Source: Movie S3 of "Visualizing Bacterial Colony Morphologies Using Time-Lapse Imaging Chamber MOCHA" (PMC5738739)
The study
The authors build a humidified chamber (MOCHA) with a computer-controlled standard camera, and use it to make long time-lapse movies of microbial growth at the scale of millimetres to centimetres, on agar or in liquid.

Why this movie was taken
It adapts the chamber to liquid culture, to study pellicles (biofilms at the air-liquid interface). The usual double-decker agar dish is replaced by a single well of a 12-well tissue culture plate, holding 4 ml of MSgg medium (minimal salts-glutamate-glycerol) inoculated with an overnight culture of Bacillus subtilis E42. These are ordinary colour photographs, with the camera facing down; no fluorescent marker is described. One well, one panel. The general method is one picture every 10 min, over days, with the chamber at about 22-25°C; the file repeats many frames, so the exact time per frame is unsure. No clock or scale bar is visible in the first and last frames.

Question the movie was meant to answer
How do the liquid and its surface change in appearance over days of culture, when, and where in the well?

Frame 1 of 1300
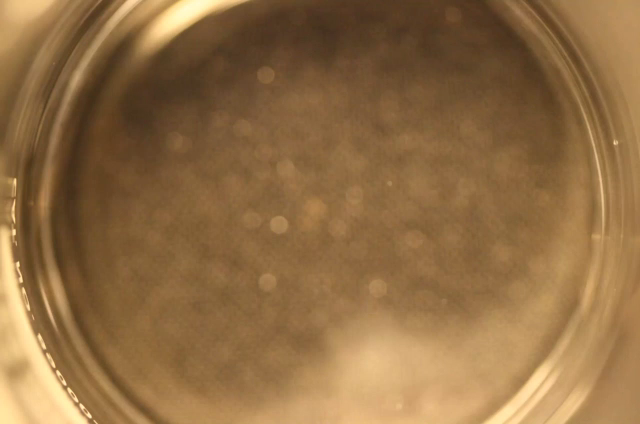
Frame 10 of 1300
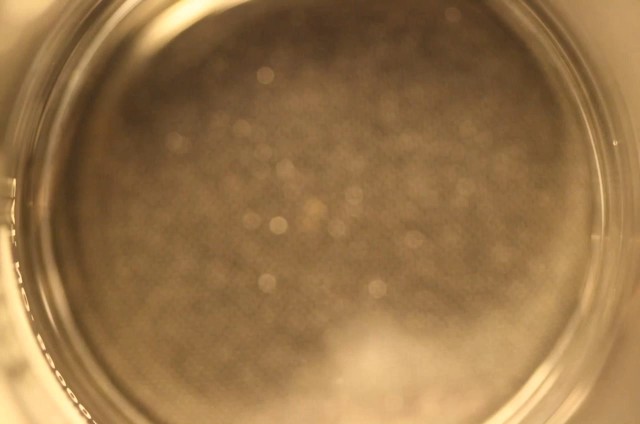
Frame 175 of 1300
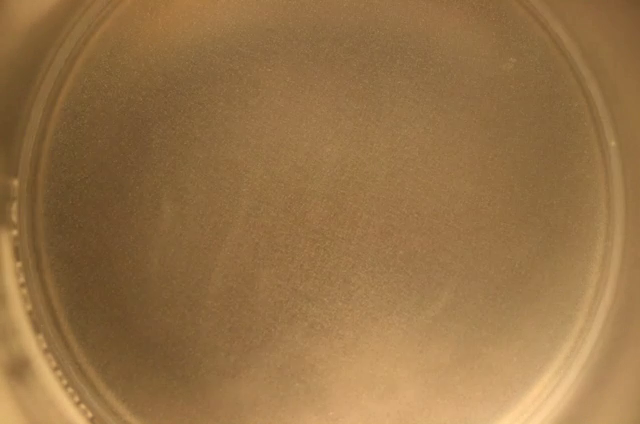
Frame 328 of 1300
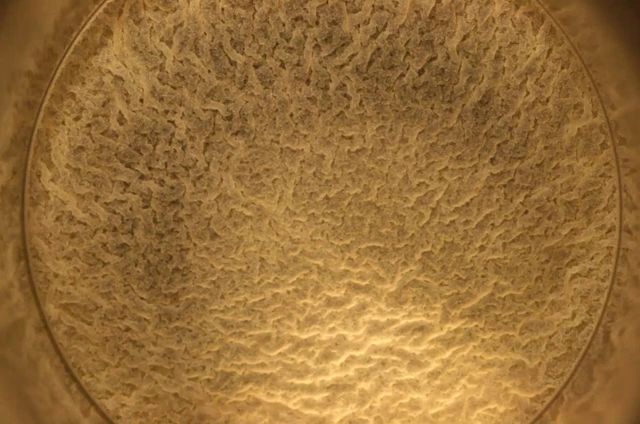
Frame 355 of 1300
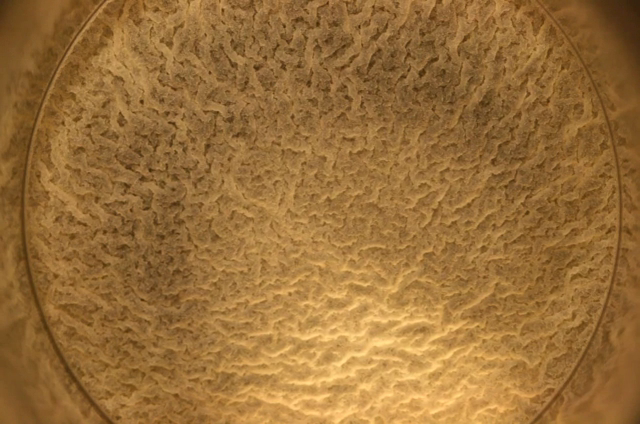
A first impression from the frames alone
Swimming streaks run along the same axis as the later sideways shift of the sheet. Seen: the pale streaks are long and mostly parallel, not a random or polygonal pattern. Their axis is roughly that along which the young sheet then shifts by about 1.7 mm, toward the brightly lit side. Faint streaks can still be made out through the first grain at frame 175, just before the shift starts near 184. Inference: one directional cue, such as a temperature or light gradient, a tilt, or organised bioconvection, may align the swimmers and then drag or bias growth of the first film. That would link the motile phase to pellicle mechanics.

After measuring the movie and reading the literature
Newborn bacterial film drifts; streaks only roughly align
In the one well filmed, swimming bacteria first make long pale streaks, then the newborn floating film creeps up to 2 mm one way while held at the wall; its folds follow the stretching this creep causes, but the streaks line up with the creep too loosely to show a shared cause.

The shared cause proposed for streaks and film shift could not be tested, and the closest direct test went against a tight link. There is one well, no replicate, no changed lamp or tilt, and no non-motile strain. The only other pellicle movie, in a beaker, shows no detectable streaks and an outward spread instead of a one-way shift (0 of 1).

What is seen is still of interest. From about frame 76 long pale streaks cross the well. They look like sinking plumes of swimming cells, known before B. subtilis pellicles form; swimming itself is not resolved here. Their axis wanders: about +27 degrees early, near vertical or slightly the other way later, with 3 abrupt changes in 25 sampled steps. The young film then moves up to 55 px, about 2 mm, toward the bright side while plate marks stay put, most in the centre and least near the wall. The motion does not start at frame 184: the first surface grain is already drifting by about 160-166, with streaks still present.

How well do the axes agree? Twenty-one of 26 streak frames fall within 20 degrees of the total film axis, but only 4 within 10, and only 11-14 within 20 degrees of the early film heading. Where both are visible together they differ by 30-50 degrees, although the streaks are then faint. Place by place, the match is positive early and negative late. This is coarse agreement that chance can produce.

The more solid result is mechanical. At 99 of 140 points the folds lie within 20 degrees of the direction in which the film has been stretched, with a median difference of 11 degrees; shuffling positions never gave better than 30, and a horizontal-lighting model gave 23. The strain reached by frame 205 already fits the folds at frame 217. The fit is very good at the lower and right sides and weak at the top, left and centre. This shows that folds and strain go together in this well. It does not show what drives the creep: heating by the lamp, tilt, surfactant, or uneven attachment or growth are all open.

The source text, Fig. 2c and the supplement report neither streaks nor creep in the well. Streaks are known (PMC6499031) and wall-driven wrinkling is known (PMC8157956). I did not find one-way creep of a wall-held pellicle matched to its folds, in eight searches limited to open papers.

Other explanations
1. Chance or coarse agreement of axes, no shared cause: about 45%. Two random axes agree within 16 degrees 18% of the time and within 25 degrees 28%; the all-frame mean alone reaches 5%. One well cannot exclude it.
2. Shared surface flow or heat/light gradient (the first reader's idea): about 25%. For: 21 of 26 frames within 20 degrees of the film axis, both axes roughly toward the bright side, positive local match in 76-97. Against: axis wanders and jumps, negative local match in 124-151, mismatch in the overlap. No flow or temperature record.
3. Streak flow itself pushes the film: about 10%. Published streaks move at about 40 um/s, the film at about 0.04-0.1 um/s (inferred timing), and drift continues after streaks are hidden.
4. Uneven wall attachment or uneven growth driving the creep, with no link to streaks: about 20%; explains the folds equally well.
Measurement rivals for the shift: camera movement or refocus under 3% (marks still, manual focus). Parallax of a sagging sheet about 7%: rim ellipse allows about 7.6 degrees of tilt, so 2 mm would need about 15 mm of sag, more than the estimated 10.5 mm depth.
Lighting rival for the folds: horizontal model median 23 degrees, 61 of 140, versus stretch 11 degrees, 99 of 140; it may explain the centre.

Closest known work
PMC6499031 (opened), nearest: B. subtilis streaks, mainly hag-expressing, form one or two convective rolls at 14 +/- 3 h before the pellicle closes, at about 40 um/s; motility and chemotaxis linked to faster surface colonization. Same: streak phase and a motility-pellicle link. Differs: side view; no streak axis from above, sideways film creep or fold/strain map in the passages read. Left as new: the one-way creep of the wall-held film and its match to folds, in one well.
PMC5884953 (opened): moving turbid areas in wells before the pellicle, absent in motility/chemotaxis mutants. No later film motion in the passages read.
PMC8157956 (opened): V. cholerae pellicles first wrinkle along 'one apparently random direction' under compression from growth against the walls; cites wall-related wrinkling in B. subtilis (Trejo 2013, not opened). Same: folds set by stress at walls. Differs: no creep or strain map in the passages read.
PMC12806025 (opened): B. subtilis bioconvection as a plume lattice; no film creep.
PMC9005697, PMC11754971 (openings only).

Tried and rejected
Camera movement; parallax as main cause; drift start at 184. My own first statement that local streak and drift maps are anti-correlated (rho -0.60) holds only late: it is positive in 76-97 and not significant in 100-121. My first zone averages of folds mismatched at top (36 degrees) and centre (30 degrees); the point-by-point test keeps these as weak zones. Flow direction along streaks: not measurable, since pattern correlation between sampled frames is only 0.3-0.55 and includes static background. Exposure steps as cause of axis turns: not in general, but frame 133 is both brighter and turned, suggesting a brief disturbance. The separated-frame control in a check peaks at zero from static detail, so it biases toward no motion. Beaker diagonal lines are background. After 328 the drift is small, reverses by about 8 px, then creeps right.

